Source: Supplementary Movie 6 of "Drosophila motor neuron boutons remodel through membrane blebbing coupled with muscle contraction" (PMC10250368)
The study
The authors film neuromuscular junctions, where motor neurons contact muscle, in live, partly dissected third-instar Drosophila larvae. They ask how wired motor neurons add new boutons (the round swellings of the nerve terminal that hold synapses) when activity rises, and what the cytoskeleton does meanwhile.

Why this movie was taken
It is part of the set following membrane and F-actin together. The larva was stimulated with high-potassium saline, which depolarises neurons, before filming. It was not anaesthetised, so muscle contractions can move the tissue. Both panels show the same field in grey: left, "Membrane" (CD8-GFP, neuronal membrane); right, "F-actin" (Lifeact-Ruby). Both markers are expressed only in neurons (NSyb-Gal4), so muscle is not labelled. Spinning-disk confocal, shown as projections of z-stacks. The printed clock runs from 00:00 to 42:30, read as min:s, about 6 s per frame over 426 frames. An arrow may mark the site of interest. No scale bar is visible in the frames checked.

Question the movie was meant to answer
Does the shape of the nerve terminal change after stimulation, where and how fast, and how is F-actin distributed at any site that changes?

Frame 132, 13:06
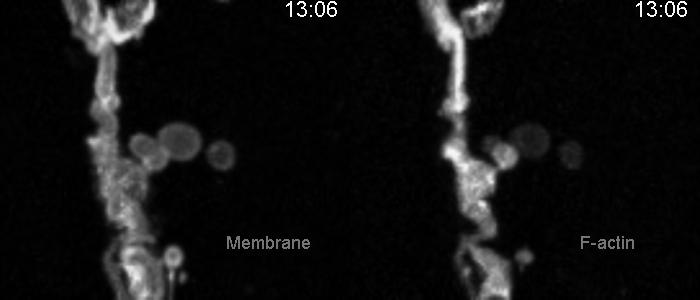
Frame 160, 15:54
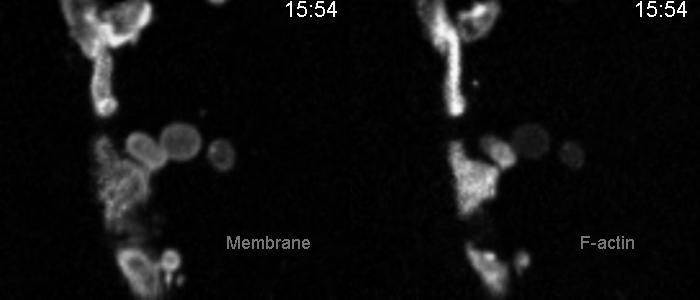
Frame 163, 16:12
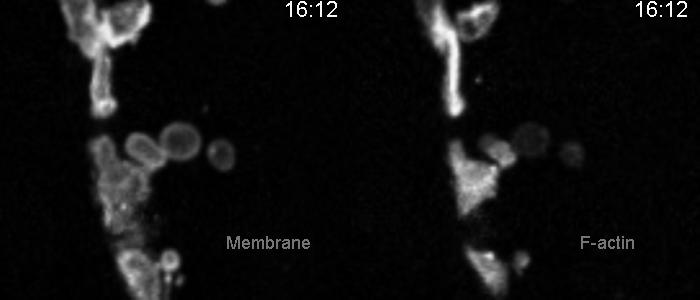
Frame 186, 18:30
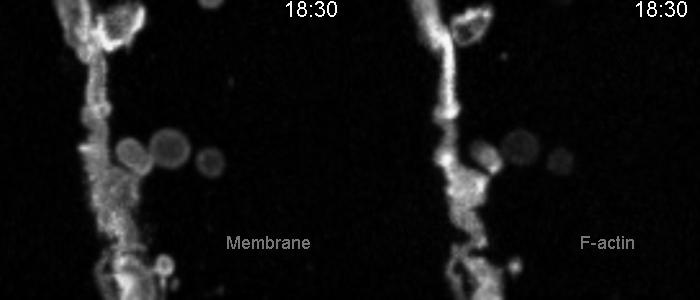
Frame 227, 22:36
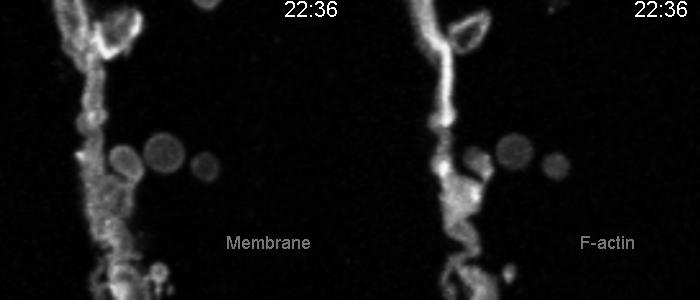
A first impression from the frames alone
The bud replaces its parent rather than adding to it: the bouton appears to relocate by budding and refilling. The bud inflates beside the parent, the boundary between them is lost from about 14:00, and then the original parent tapers into a tail while the bud side becomes the round head. The pair looks like one head on a stalk running to the branch from about 24:12 to the end. Counting new buds would score an addition, while the final anatomy has the same number of round compartments. If volume moved from parent to bud, this would be a way to reposition a bouton or turn a sessile bouton into a stalked one. I infer the volume transfer from projected outlines only.

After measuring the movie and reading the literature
A nerve bouton seems to shift into its bud
In one event in one movie (1 of 6 movies looked at), a small bud swells beside a nerve-ending bouton, the wall seen between them fades within about two minutes, and over the next half hour the old bouton narrows to a stalk while the bud becomes the round head; whether material actually moved from one to the other was not tested.

What could not be tested comes first. The movie is a projection of one event, without z-stacks, a cytoplasmic tracer, synaptic stains or a myosin channel. Transfer of volume from parent to bud, its cause, and continuity in depth therefore remain inferences.

The shapes the first reader described are there. A bud grows from the bouton nearest the branch, and the pair stand as two closed membrane outlines until about frame 128. The ridge between them then fades: relative prominence 0.23 at frame 128, 0.04 at 13:30, zero at 14:18, and near zero in sampled frames to 300. No frame jump occurs there. The measure rises again after frame 360, probably because the shrunken parent's end wall enters the window. Afterwards the structure is a capsule, then a round head on a stalk.

Outline volumes, assuming round cross-sections, go from 6.7 to about 13 on the bud side and from 9.8 to 4.2 on the parent side. The total goes from 16.5 to 22.4 and back to 16.0 (thousand cubic pixels). The widest point moves about 10 pixels, unevenly. The neighbour shrinks meanwhile, so general swelling cannot explain the bud side. F-actin shifts towards the head (bud/parent about 0.4 to 1.25), but absolute brightness also steps in the neighbour.

Against 'refilling from the parent': the parent side rose while the bud inflated and thinned only later. Inflow from the branch followed by separate contraction of the old end would look similar, and depth overlap is not excluded. So a shift of the rounded body is supported in projection; its source is not.

The full sequence appears in 1 of 6 movies. In Movies 7 and 9 bud and mother stay distinct; in Movie 8 two lobes become one without a tapering parent; in Movies 11 and 12 boutons shrink without merging.

The paper shows this event in Fig. 2b,d, including the fading line, as formation and stabilization, and Supplementary Fig. 6a plots mother and new bouton to the end. Supplementary Fig. 2 counts about a quarter of events in which two boutons resolve into one, 'elongation', said to enlarge the mother. The merge is therefore known. What I did not find reported is that the mother end withers and total outline volume returns to its start. Other papers opened describe budding as addition, loss of ghost boutons, and redistribution in blebbing germ cells.

A test: photoactivate cytoplasm in the parent, and segment z-stacks of 'elongation' events to see which end keeps the volume.

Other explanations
1. Overlap in projection: bud above or below the parent, with rotation removing the ring edge. For: the parent is a full closed ring at 98-128 and there is no depth. Against: axis stays close to 45 degrees, no frame jump at 132-144, one outline persists afterwards. 0.2-0.25; only z-stacks can exclude it.

2. Two separate events: bud inflation fed from the branch, then shrinkage of the old end with volume lost to the branch or solution. For: total rises then falls, parent thinning starts minutes after the ridge is lost, neighbour shrinks, boutons shrink without budding in Movies 11 and 12. Against: the bud side keeps growing while the parent side falls. 0.4 as a contributor; compatible with the merge.

3. The paper's 'elongation': two boutons resolve into one larger mother. Fits the merge; does not fit the end state, where the total is about the initial total and the mother end thins.

4. Bleaching, display or focus artefact: unlikely for shape. Absolute actin rise is not trusted because of the step near frame 228.

5. Drift of the branch pulling out a tether: the terminal moves throughout. Could contribute to tapering; not tested. 0.2.

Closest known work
Nearest: PMC10250368 (source; passages and figures opened). Same event in Fig. 2b, and a counted 'elongation' class in which two visible boutons become one. Differs: it says the mother gets bigger. Left as new, from one event: the mother end thins to a stalk, the round body ends at the bud's position, and outline volume returns to its start.

PMC6709223 (passages opened): rapid budding of boutons in high K+, continuous imaging. Differs: buds are additions; no merging back or parental loss in the passages read.

PMC2724735 (passages opened): ghost boutons mature, or detach, shrink and disappear. Differs: the new bouton is lost, not the parent.

PMC6391022 (passages opened): bleb inflation in zebrafish germ cells is redistribution of cytoplasm at constant cell volume. Same physical idea; differs in cell type, and here the total outline volume rises transiently.

PMC3989058 and PMC9337749 (not opened, search results only): blebs in cell migration, not neurons.

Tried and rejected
- A first F-actin kymograph with a wrong panel offset was blank; 350 px was then used.
- Two segmentations failed at some times: the neighbour leaked into the pair (checks and earlier-time frames around 114 and 162-210), and the branch captured the head after frame 230. Those numbers were discarded; a check was used.
- Return of the ridge after frame 360: read as the shrunken parent's end wall, not tested separately.
- Splice or focus jump as cause of the ridge loss: none at 132-144.
- Bouton fits in Movie 12 scatter too much for a claim of transfer there.
- Searches for bouton displacement or fusion found nothing closer.

